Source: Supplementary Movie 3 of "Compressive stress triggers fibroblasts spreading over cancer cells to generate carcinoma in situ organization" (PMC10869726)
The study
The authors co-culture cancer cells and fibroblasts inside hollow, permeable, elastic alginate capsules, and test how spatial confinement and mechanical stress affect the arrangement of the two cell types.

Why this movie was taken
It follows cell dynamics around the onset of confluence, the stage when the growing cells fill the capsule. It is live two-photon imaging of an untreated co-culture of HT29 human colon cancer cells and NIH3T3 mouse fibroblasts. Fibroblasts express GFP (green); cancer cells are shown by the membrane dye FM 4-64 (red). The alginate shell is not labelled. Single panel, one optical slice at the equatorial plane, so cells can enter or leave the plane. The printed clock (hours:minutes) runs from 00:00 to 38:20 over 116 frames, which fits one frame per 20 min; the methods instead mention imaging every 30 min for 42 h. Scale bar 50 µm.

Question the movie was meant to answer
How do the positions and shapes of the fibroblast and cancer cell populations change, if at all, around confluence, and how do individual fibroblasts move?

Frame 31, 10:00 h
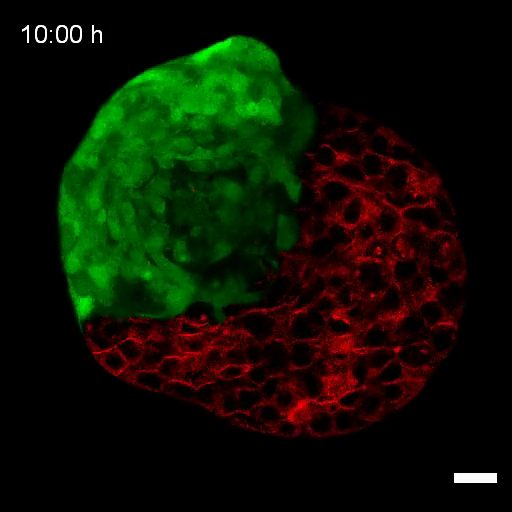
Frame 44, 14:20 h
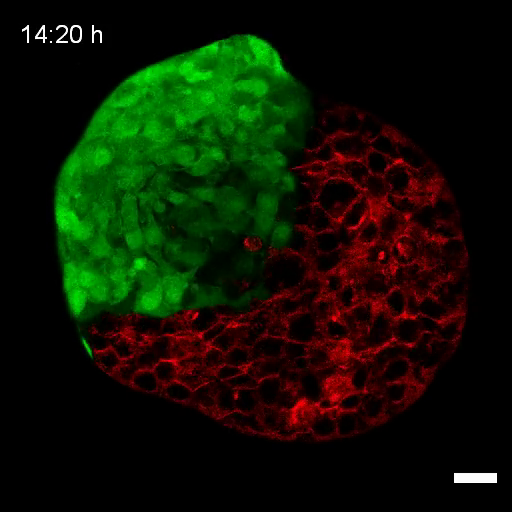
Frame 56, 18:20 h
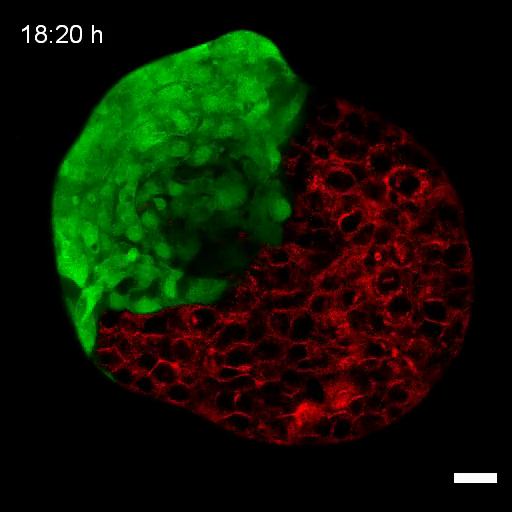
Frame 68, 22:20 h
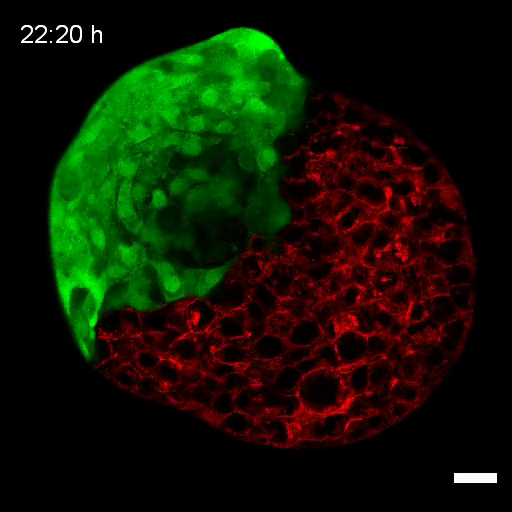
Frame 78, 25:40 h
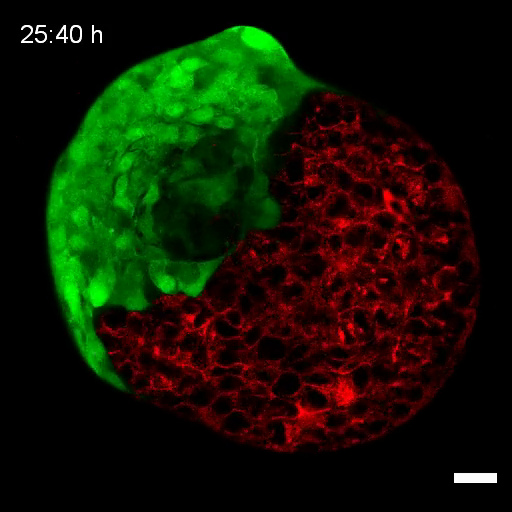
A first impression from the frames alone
Fibroblast encirclement resembles active wetting: a pinned edge, then a thin film that advances by stick-slip. Seen: for about 14 h the fibroblast edge only probes. Thin GFP-positive edges then run ahead of the bulk mass at both ends, with stalls, retreats and bursts (about 100 µm from 31:40 to 34:40, then no net gain by 38:20). Over the same period the inner interface changes from a re-entrant corner to a nearly straight oblique line. Overall growth stays slow and steady, so cell rearrangement sets the pace. Inference: the fibroblasts behave like an active droplet whose contact line depins, with a thin precursor film on the wall or tumour surface. Known: tension-based sorting can also give envelopment, but it predicts smoother spreading and, for contractile fibroblasts, usually a core position.

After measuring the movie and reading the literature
Fibroblasts wrap tumour as strands, not film
In one optical slice of one capsule the fibroblasts seem to creep round the tumour as a thin jerky film, but the projection of the same capsule shows separate strands that start at different times, many of them outside the slice.

What cannot be tested comes first. The movie is one plane of one capsule and the stack is not supplied, so contact angle, film thickness and plane entry are unmeasured. The projection (Movie 4, same capsule) is the best available check.

The first reader described the slice well. The lower fibroblast edge probes until about 15 h, advances in steps, gains about 105 um between 31:40 and 34:40, and then stops. The upper edge holds until about 25 h. The capsule contents grow slowly and steadily. The inner interface does more than straighten: its bulge into the tumour peaks at 12 h, vanishes at 29-34 h and then slightly reverses, in 9 of 9 settings.

The word film does not survive. The projection shows fingers and chains with holes between them. Green detached from the bulk lies at the upper rim in 23 of 56 late slice frames, and the lower arm is broken in 12 of its last 15. Nor is the slice edge the front: at the upper end, projected strands moved about 45 deg onward while the slice edge stood still. This is what a plane cutting a strand network gives. The paper says as much in other words: fibroblasts migrate as chains, and Fig. 2a shows them.

Pinning is weaker than it looked. A delay before spreading appears in 2 of 2 capsules, but within this capsule ten sectors begin anywhere from 7 to 29 h. There is no single depinning.

Stick-slip is undecided. I expected the projected front to be smooth; it was not. Rim fronts in projection stall and retreat about as much as in the slice. Only total covered area is smooth, and that averages many strands. Ordinary protrusion and retraction would look the same. The lower burst is continuous in its first half, so it is not purely strands entering the plane; earlier projected strands in that sector leave plane entry open.

Mechanism is untested here. In the paper, myosin and ROCK inhibitors did not block envelopment, while myosin IIA loss in either cell type delayed it, and simple differential tension was rejected. Its supplement already models contact angle and interface curvature. What remains new is small: a timed interface reversal in one capsule, following the first strands but preceded by only 6 of 10 sector onsets. Clock and Methods disagree on 20 or 30 min per frame, so absolute times and rates are uncertain.

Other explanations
(1) Active droplet with pinned edge, precursor film and stick-slip. For: delay in 2 of 2 capsules; jerky fronts also in projection; interface reversal in 9 of 9 settings; retraction on release. Against: holes and strands; onsets scattered from 7 to 29 h rather than one depinning; blebbistatin and Y-27632 did not block spreading (Suppl. Fig. 2b), although myosin IIA loss in either cell type delays it. Jerky strands are also what ordinary protrusion and retraction give, so stick-slip is neither shown nor excluded. 12% in the strong form.
(2) Carried by tumour growth alone. Against: radius grows about 0.9 um/h, projected sector fronts gain 135-250 um. 3% as sole cause; growth pressure as trigger is the paper's thesis and is not tested here.
(3) Tension-driven engulfment. For: smooth total area, interface reversal. Against: fibroblast tension stays higher and the authors reject simple differential tension; they warn that the tension values were taken up to 30 min after release. 10%.
(4) Arms pre-existing and drifting in. Against: no long strands in projection at 0-8 h. Under 2% overall; open for individual patches.
(5) Viscous fingering. For: digitated front. Against: the authors find 3T3 tissue more viscous (n=3 spheroids). 8%. Figures overlap.

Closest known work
Nearest: PMC10869726 (source, opened). Same capsule, same envelopment, chains, fingers and wetting model. Left as new: only the measured interface reversal and the scatter of onsets in one capsule.
PMC12442610 (passages opened): breast cancer spheroids wet a flat matrix with a precursor film and falling contact angle; one tissue, 2D substrate.
PMC10618488 (passages opened): a ring of cancer-associated fibroblasts slides over and compresses cancer cells; two tissues, but flat gel and no closed capsule.
PMC11908352 (abstract only): active wetting of epithelial tissue.
Searches for tissue stick-slip or two-tissue fingering in capsules gave no biological match: weak evidence of absence.

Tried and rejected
Withdrawn from the first version: (a) 'the combined front is smooth, so no stick-slip' - true of total area only; rim fronts in projection are as jerky as in the slice. (b) 'sectors start at 12.7-16.3 h' - depended on five wide bins; with ten narrower sectors onsets are 7.0-28.7 h at threshold 30 and 4.3-29.3 h at threshold 45. (c) 'strands precede flattening by 15-19 h' - flattening starts by 15-21 h. Also rejected: bulge from film tips (-81 um), biased by moving chord ends; projected outermost angles after about 32 h, which wrap; the 25 h break, an acceleration and not an onset. A check failed with an error. The scale bar spoiled one sector of a check and was masked in a check. Dim GFP in the deep fibroblasts may bias the interface; agreement of three thresholds limits but does not remove this. Chord lengthening also enters the bulge measure.

